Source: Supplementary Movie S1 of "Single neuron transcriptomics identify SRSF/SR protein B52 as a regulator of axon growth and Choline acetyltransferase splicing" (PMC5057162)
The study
The authors compare the transcripts of two sibling neurons taken from living Drosophila embryos, choose one gene, B52, which encodes an SR-family RNA splicing factor, and test what it does in neurons, in muscle movements and in the larva by removing or raising its function.

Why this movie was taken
It compares whole larvae of two genotypes, homozygous B52ΔS2249 (a null mutant made by imprecise P-element excision) and heterozygous B52ΔS2249/TM3 siblings, which keep one normal copy. Larvae were placed on the lid of a petri dish and recorded continuously under a dissecting microscope. The image is greyscale, with no fluorescent marker; larvae appear light on a dark background. A white arrow marks a B52ΔS2249/TM3 sibling. It is a single view with black side bars; other larvae carry no genotype label in the two frames seen. Exact larval age, frame interval, duration and scale are not stated for this movie, and no clock is printed.

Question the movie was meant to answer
How do larvae lacking B52 compare with their heterozygous siblings in body size, shape and crawling?

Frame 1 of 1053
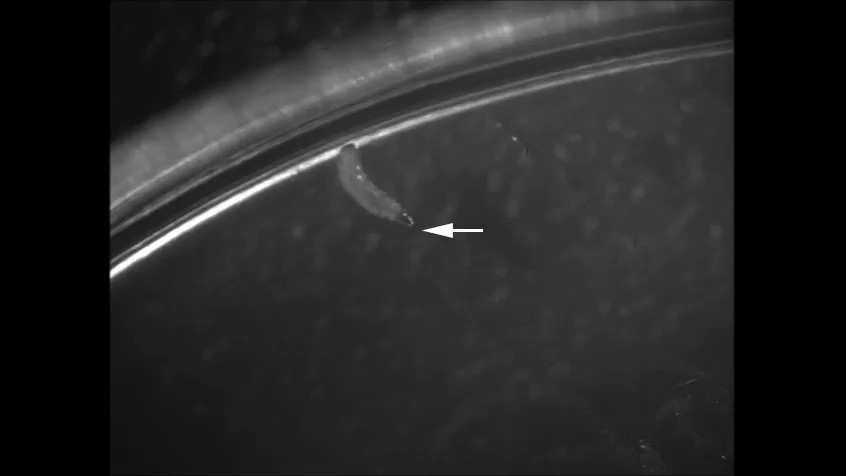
A *Drosophila* larva crawls by passing waves of muscle contraction along its segmented body. Motor neurons in the ventral nerve cord fire segment by segment, body-wall muscles shorten against the fluid-filled cavity, and the mouth hooks and ventral denticles grip the ground. In larvae generally, forward waves run from tail to head, while asymmetric contraction on the two sides bends the body for turning. Growth depends on feeding, so a fault in nerve, muscle or metabolism can leave a larva both small and weak.

B52 is an SR protein that helps choose splice sites in many pre-mRNAs, so its loss could disturb several of these tissues at once. The movie compares null larvae with siblings that keep one normal copy; whole-body behaviour alone cannot say which tissue fails.

The arrowed heterozygote has built a plump, tapering body and holds it in a smooth curve, with one end against the lid's rim, a posture that fits turning or exploring an edge. Its narrow free end carries dark and bright structures, but whether these are mouthparts or tail spiracles is unclear. A much thinner sliver nearby may be a small larva, though its identity and genotype are unproven. One frame cannot show whether either is crawling.

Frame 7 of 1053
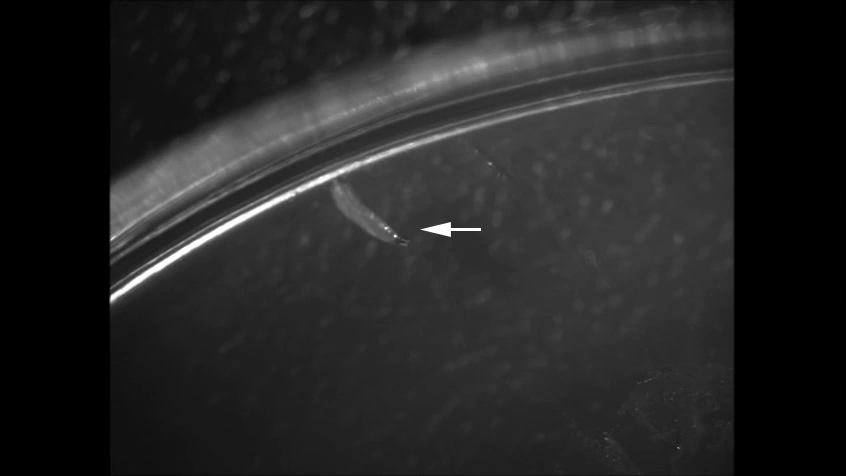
The heterozygous larva straightens its curved body and draws away from the rim. The end that overlapped the rim now lies just inside it and has narrowed from a blunt tip to a taper, while the free end reaches slightly farther into the lid. The whole view shrinks and shifts, so the larva's smaller appearance is not real shortening; relative to its surroundings it is, if anything, slightly longer and slimmer.

That shape change fits relaxation of longitudinal muscles on the inner side of the bend, with body fluid pushed into the lengthening segments, as in the extension phase of a stride. Motor neurons probably drive it, but no travelling contraction wave can be followed here. With head and tail still uncertain, this could be forward crawling away from the edge or a backward retreat.

The thin sliver keeps its place relative to the rim, so it shows no movement of its own. It could be debris or a still larva, and says nothing yet about the mutants.

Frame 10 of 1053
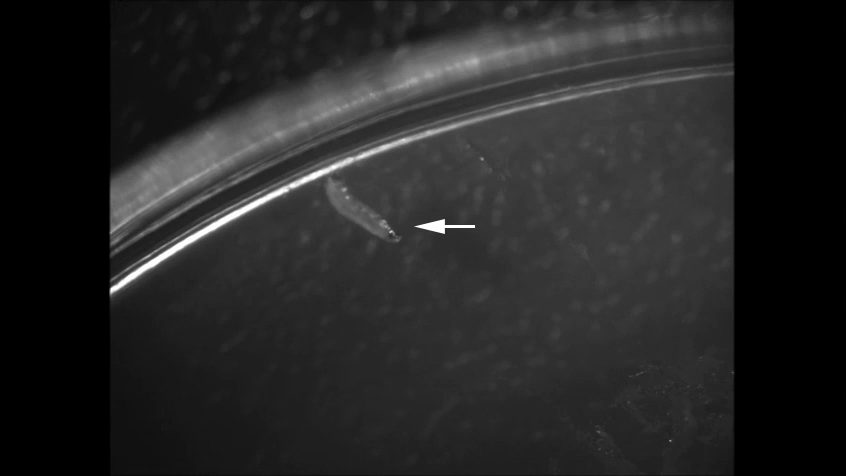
The heterozygous larva reshapes its body without travelling. Once the view's shift is allowed for, both ends stay near where they were beside the rim. The end nearest the rim goes from a narrow taper to a broader, rounder tip, while the dark-tipped free end, which stuck out as a slim point, becomes blunter and its dark structures look less extended. Overall length changes little.

This fits segments at both ends shortening and widening as muscles press on body fluid whose volume stays constant, so the earlier slimming was probably one phase of a repeating movement rather than the start of a steady departure. Bright points now also line the flank near the rim, appearing abruptly; they are probably highlights on the cuticle, so a slight roll could explain part of the shape change.

I still cannot follow a contraction wave or tell head from tail. The sliver remains fixed, and the mutants' crawling is untested.

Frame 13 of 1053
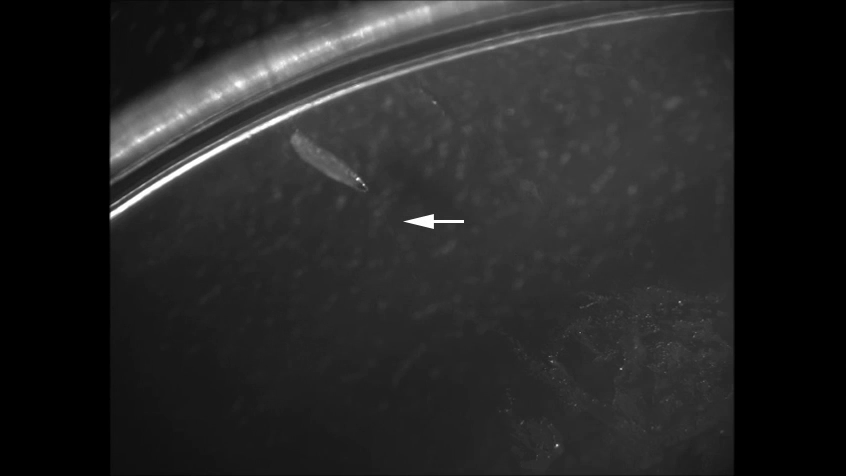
The heterozygous larva now takes what looks like a real crawling step. Measured against the fixed sliver and speckles on the lid, to allow for the moving view, the body leaves the rim by a small part of its length. The rim end draws in first while the free end barely moves, shortening the body; the free end then reaches forward, leaving a straighter, slimmer larva that holds nearly the same shape into the current frame.

Trailing end first, leading end last is the order expected when segmental motor neurons drive a contraction wave along the body, though the wave itself is not resolved. The slender, dark-tipped leading end is probably the head with its mouth hooks, and the blunter rim end the tail. A backward wave would give the same order, so this remains provisional.

This step weakens my earlier doubt that the larva was departing. The sliver stays still, and no identifiable mutant is available for comparison.

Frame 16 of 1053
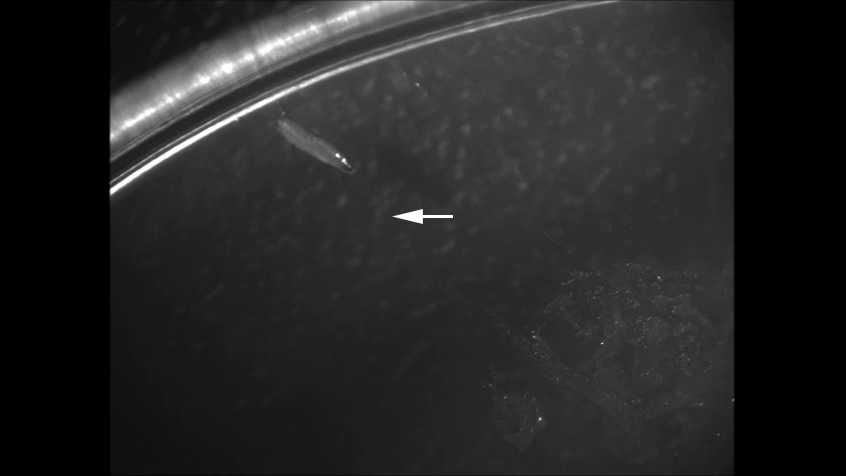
The heterozygous larva appears to begin another stride, and so far only its trailing half has moved. Measured against the fixed sliver, the blunt rim end pulls inward by roughly a tenth of the body's length or less, uncovering a speck on the lid that had touched its tip. The dark-tipped end stays almost where it was, so the body is slightly shorter even after allowing for the shrinking view. Most of the draw-in comes early; afterwards the larva nearly holds its place.

Posterior muscles are probably shortening and lifting the tail's grip while the presumed head stays anchored, as when a forward wave starts. A shallow notch appears midway along one flank, which might be a contracting segment or a slight bend; I cannot see it travel.

This repeats the trailing-end-first order of the last step, supporting coordinated crawling, though the head has yet to advance. The sliver remains still, and no mutant is identifiable.

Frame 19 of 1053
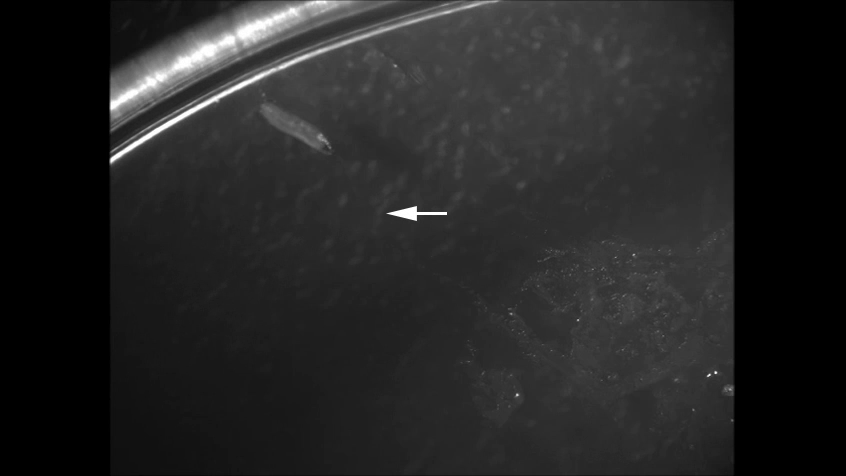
The heterozygous larva is still gathering its body for the stride that began in the last interval. The rim end draws farther inward, widening its gap from the speck it had uncovered, while the dark-tipped end hardly advances against fixed marks on the lid. The body shortens by roughly a twentieth after allowing for the view's shift and slight shrinkage, and its front half looks fuller and blunter.

This fits tail-side segments pulling forward against an anchored front, with muscle shortening pushing body fluid into the front segments. The two discrete highlights near the tip have broken into a cluster of smaller points, perhaps because the cuticle there is folding as segments compress, though a slight roll could do the same. No narrow contraction wave can be followed, and the reach that would complete a forward stride has not happened.

The sliver remains still. A bright-spotted object enters at the edge of view, too incomplete to identify as a larva, let alone a mutant.

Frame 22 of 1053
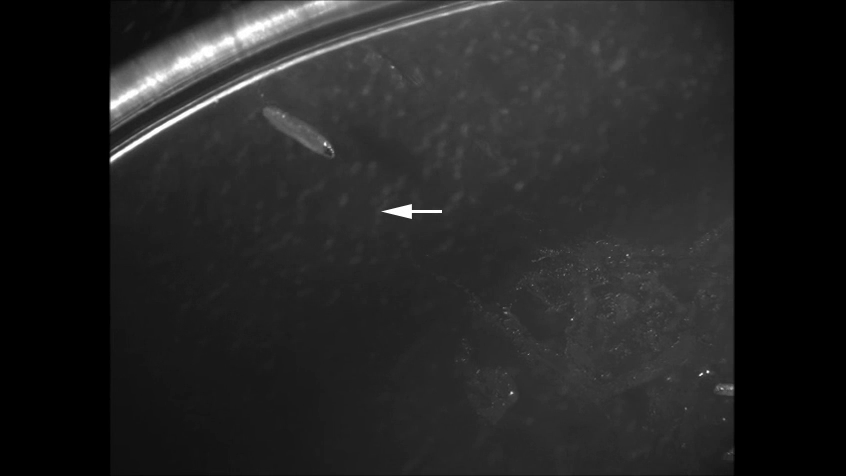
The heterozygous larva now advances its presumed head, giving the reach that was missing from this stride. Measured against fixed marks, the dark-tipped end moves farther into the lid by about a twentieth of body length. The rim end follows by a similar amount, widening its gap from the speck, so overall length hardly changes. The shift comes early in the interval, after which the larva holds its new position.

With both ends advancing and length conserved, front segments are probably extending while the tail is still being drawn up, or two contraction phases fall between images too far apart to separate. The leading tip becomes rounder and shows its dark structure more clearly, which fits mouthparts drawn back or a slight roll. The head-first reading remains provisional.

More of the object at the far edge is in view: its smooth, rounded body with bright spots looks like a larva. It keeps its place relative to nearby debris, and its genotype is unknown.

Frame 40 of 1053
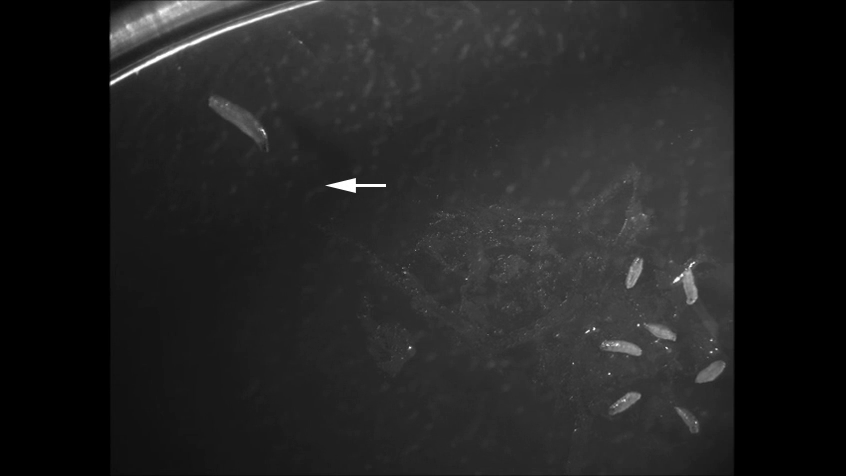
The heterozygous larva keeps crawling away from the rim, its body advancing by about a third of its own length relative to fixed specks. The dark-tipped end repeatedly reaches out as a narrow point and draws back blunter while the rim end follows in uneven steps. By the current frame that slender tip bends sharply to one side while the rest of the body keeps its line. This sustained progress and probing strengthen my view that it is the head; one-sided contraction of anterior muscles probably produces the bend, perhaps starting a turn.

The edge object proves to be one of a cluster of seven larvae, about 40–50% as long as the arrowed animal and stubbier. Those visible throughout keep their spacing and orientation relative to nearby debris. Because only the sibling is arrowed, they are probably B52 nulls, which would suggest poor growth and little crawling. Short immobility cannot distinguish failed neurons or muscles from general weakness, rest or death.

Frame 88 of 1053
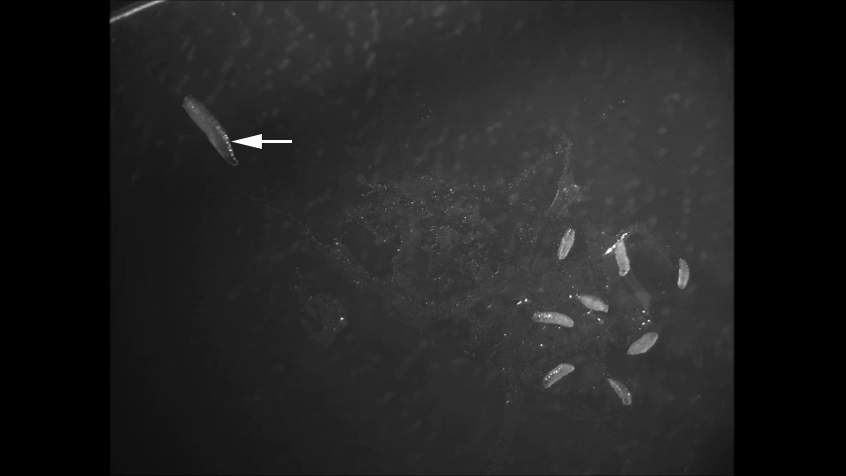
The heterozygous larva alternates crawling with head sweeps, then turns onto a slightly new heading. The sharp head bend I thought might start a turn soon straightens out, so it was a brief probe. The body then advances roughly straight until the presumed head swings to the same side again, and forward progress slows while it stays bent. This time the trunk follows, straightening about 10° or so off its earlier line as crawling resumes. Relative to fixed debris, the animal gains about two-thirds of a body length.

Asymmetric contraction of anterior muscles probably bends the head, then more symmetrical waves along the trunk carry the body onto the new heading. In larvae, such head casts sample the surroundings before the animal commits to a direction.

An eighth small larva comes into view at the outer edge of the group, and it is already moving. Measured against its neighbours, it creeps about 0.3 of its own length along its body axis while turning nearly 20°. That gradual travel probably comes from weak body-wall contractions. The other seven keep their positions and orientations, which strengthens the contrast in locomotion, although none is labelled as mutant and small movements in place could go unresolved.

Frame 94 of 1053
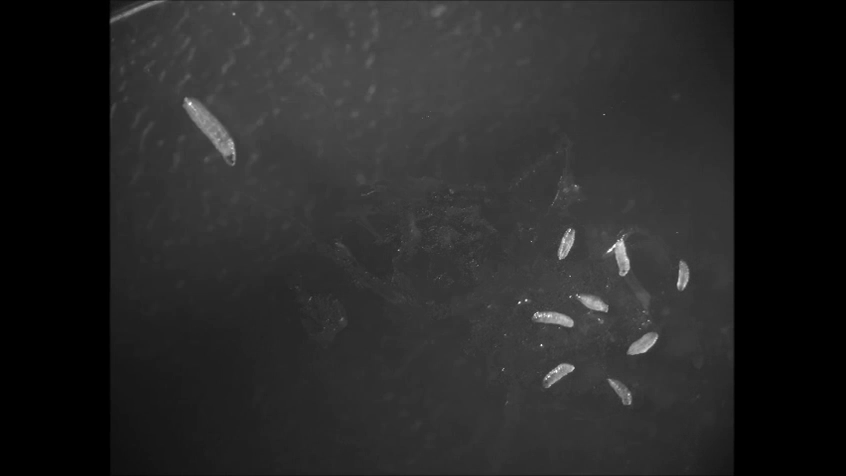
The heterozygous larva pauses its forward progress and repositions only its head. Its tail stays in place against fixed marks on the lid. The leading tip changes from a slender hook angled to one side to a blunter end swung slightly the other way, with only a few percent loss of body length. Anterior muscles are probably relaxing on one side and contracting on the other while the head draws in slightly, a small probe rather than a stride. A slight roll could contribute.

The lighting changes abruptly, so the larvae's brighter bodies and altered highlights are not physiological. It does reveal a dark patch inside the leading tip, where the mouth hooks and pharyngeal skeleton should lie, and small projections at the trailing end that could be posterior spiracles. Both strengthen the head-first reading of its crawling.

The outermost small larva keeps creeping, by roughly 5–8% of its length, even while its larger sibling pauses. The other seven keep their places and postures, but this interval is too short to add much.

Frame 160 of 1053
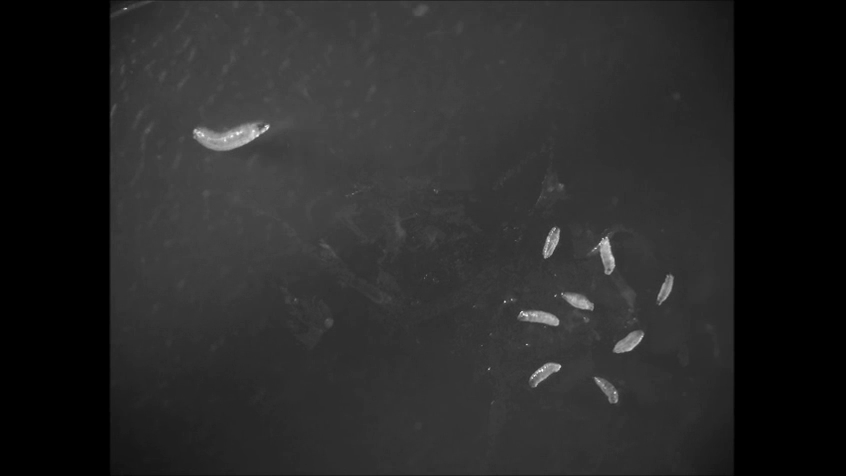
The heterozygous larva makes a larger turn, choosing a heading through a series of head sweeps. It hooks its head to one side, swings it to the other, and its trunk follows that second bend with a stride. With the tail then planted, it throws the front third sharply back to the first side, swings past the midline again, and finally resumes crawling that way, about 55° off its original line. Anterior muscles probably contract alternately on the two sides before a wave draws the tail forward, by about half a body length overall. Paired dark streaks in the extended tip fit the mouth-hook skeleton, so the head assignment is now fairly secure.

The outermost small larva continues its slow travel, shifting by about half its own length relative to its neighbours while uncurling and tilting by a further 15–20°. It is probably crawling slowly, although passive sliding remains possible. If it is a B52 null, loss of B52 weakens locomotion without abolishing it. The other seven hold position.

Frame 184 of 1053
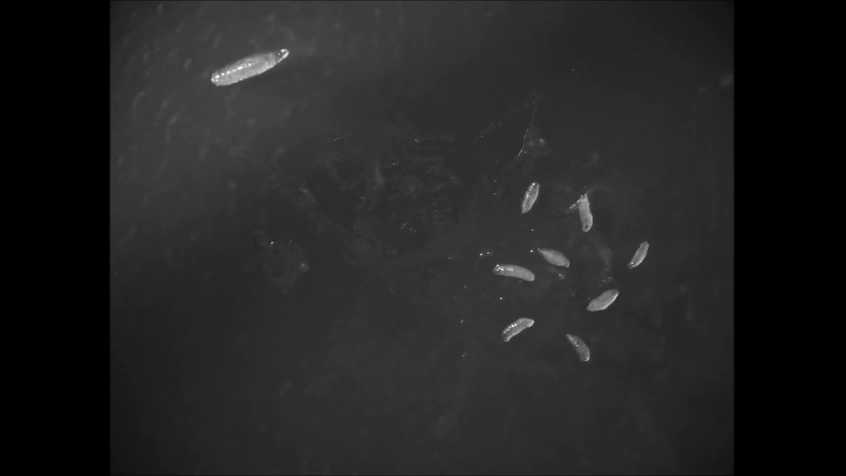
The heterozygous larva completes its turn by bringing the trunk into line with its new heading. Its bent body straightens, swinging the tail-to-head axis another 15–20° toward the side the head had chosen, once the view's slight rotation is discounted. The head reaches out as a slender tip, lengthening the body, and then becomes blunter as the tail continues to catch up. Overall it advances by nearly half a body length. One-sided contraction has probably given way to symmetrical forward waves, although the waves themselves remain unresolved.

The outermost small larva again creeps along its long axis, head or tail first unknown, now by about a fifth of its length and toward its neighbours. This gradual, repeated travel favours weak crawling over passive sliding. It covers roughly a fifth of the heterozygote's distance, or about half as far in body lengths, so small size could explain part of its slowness. The other seven show no resolvable movement, and all eight genotypes remain inferred.

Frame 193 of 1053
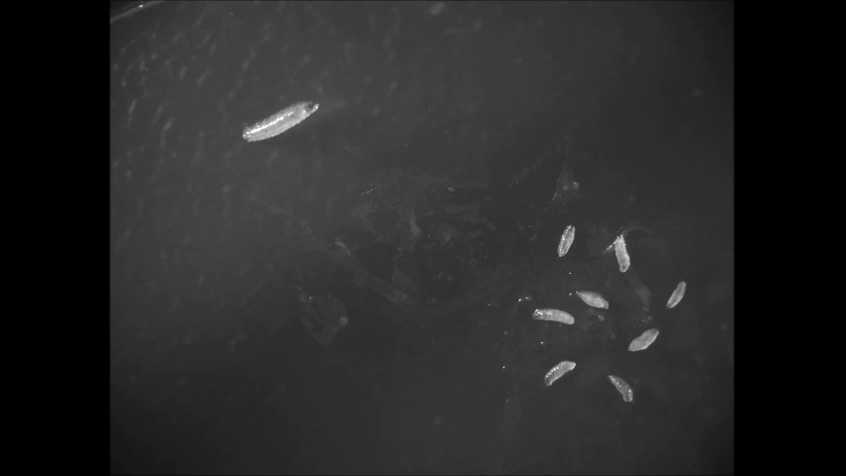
The heterozygous larva pauses between bouts of crawling, holding the heading it reached at the end of its turn. Once the view's jump and slight rotation are discounted, tail and head keep their distances from the small larvae and fixed debris, and the body neither lengthens nor bends appreciably. The head end makes only a small change: it stays a slender point at first, then looks a little blunter, with its dark mouthpart region clearer. Anterior muscles may be drawing the head in slightly, but a small roll could look the same, and the changed highlights along the flank may simply follow from the larva's new position under the lamp.

The outermost small larva also pauses, then near the end shifts by roughly 5% of its length along its earlier path, probably the start of another step. Crawling broken by pauses is therefore common to both animals. The other seven hold their places and postures, but so does their healthy-looking sibling here, so this short stretch cannot tell immobility from rest. Their clear difference remains small size, with genotype still inferred.

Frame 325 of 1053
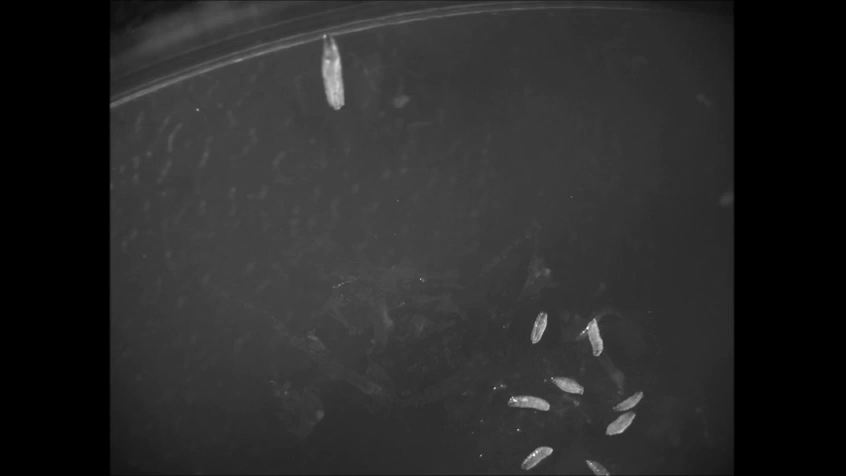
The heterozygous larva resumes crawling, then makes its sharpest turn yet and runs back to the lid's rim. It first advances with small head deflections. It then draws its head in and swings its front third to one side, so the body forms a hook, and the trailing body straightens behind the head on a line about 70° off the heading it held at the start. One-sided contraction of anterior muscles followed by symmetrical waves would produce this order. It ends about two body lengths from its starting point relative to fixed debris, with its dark-tipped head at the rim.

The outermost small larva also travels steadily, by about one of its own body lengths, rotating about 25–30° until it lies almost alongside a neighbour. Travel combined with turning makes passive sliding unlikely. It covers about a fifth of its sibling's distance, but about half as far in body lengths, so small size probably explains part of its slowness. If it is a B52 null, its motor circuit and muscles still support weak crawling and steering.

The small larva beside the bright streak of debris draws in a dark-spotted terminal knob, re-extends it and ends shifted by about 5% of its length away from it, a weak single step. The others show no resolvable travel.

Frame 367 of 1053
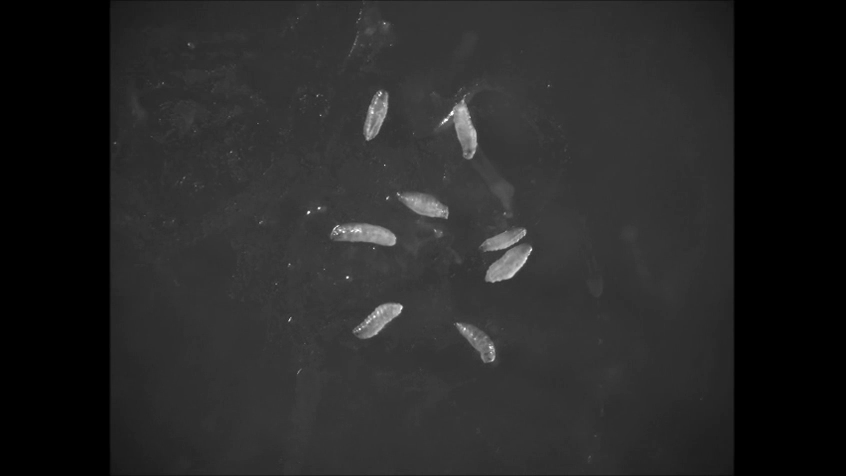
The heterozygous larva crawls onto the lid's rim. Against fixed debris its tail advances by about 0.4 of its body length and its head by about a quarter, so its front overlaps the rim and the body looks roughly 15% shorter. Forward waves probably bunch the trunk behind an obstructed head, though tilting up the wall would also foreshorten it. The view then leaves it, so its later movement is unknown.

The outermost small larva continues creeping along its long axis by roughly 0.4 of its own length, rotating slightly until it lies fully alongside its neighbour. This supports active but slow locomotion; the other seven hold place and posture.

Closer magnification, not growth, enlarges the small larvae. Several show regular segmental ridges, and one has paired lengthwise lines that may be tracheal trunks. If these are B52 nulls, they built a segmented body, perhaps with help from maternally supplied B52, so poor growth and weak movement seem more likely than gross patterning failure.

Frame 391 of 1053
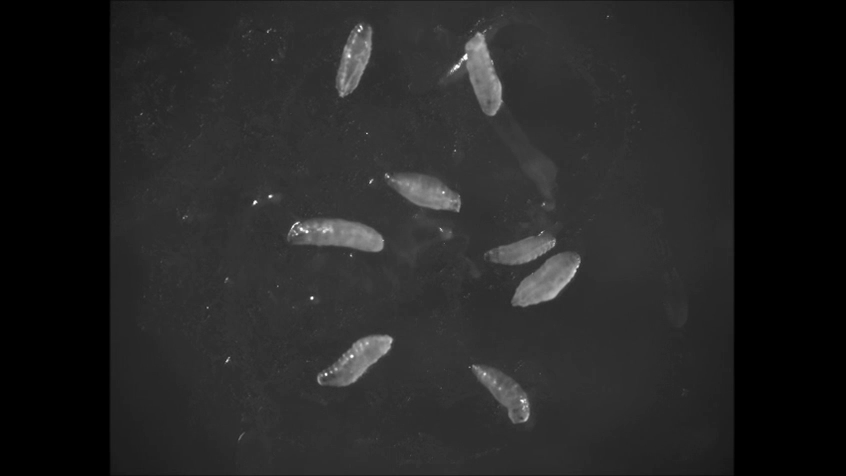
The outermost small larva keeps creeping, now sliding past its neighbour by about a quarter of its body length along its own axis. It also turns roughly 6°, opening its angle to the neighbour. Repeated body-wall contractions, slightly stronger on one side, could drive this, though no wave is resolved. Its leading end shows some dark structure, possibly mouth hooks, which weakly favours head-first travel.

The small larva beside the bright streak of debris takes a step. Its dark-spotted terminal knob draws in until that end is smoothly rounded, and at the same time its opposite end pushes out past fixed debris, so the whole body shifts by nearly a tenth of its length away from the knob with little change in length. Contraction at the knob end passed on along the body would do this. If the knob is the head, as its dark spots suggest, the step is backward. Lack of obvious travel in these larvae therefore need not mean paralysis or death.

The other six hold position and posture. If these are B52 nulls, some muscle activity persists, but progress remains weak.

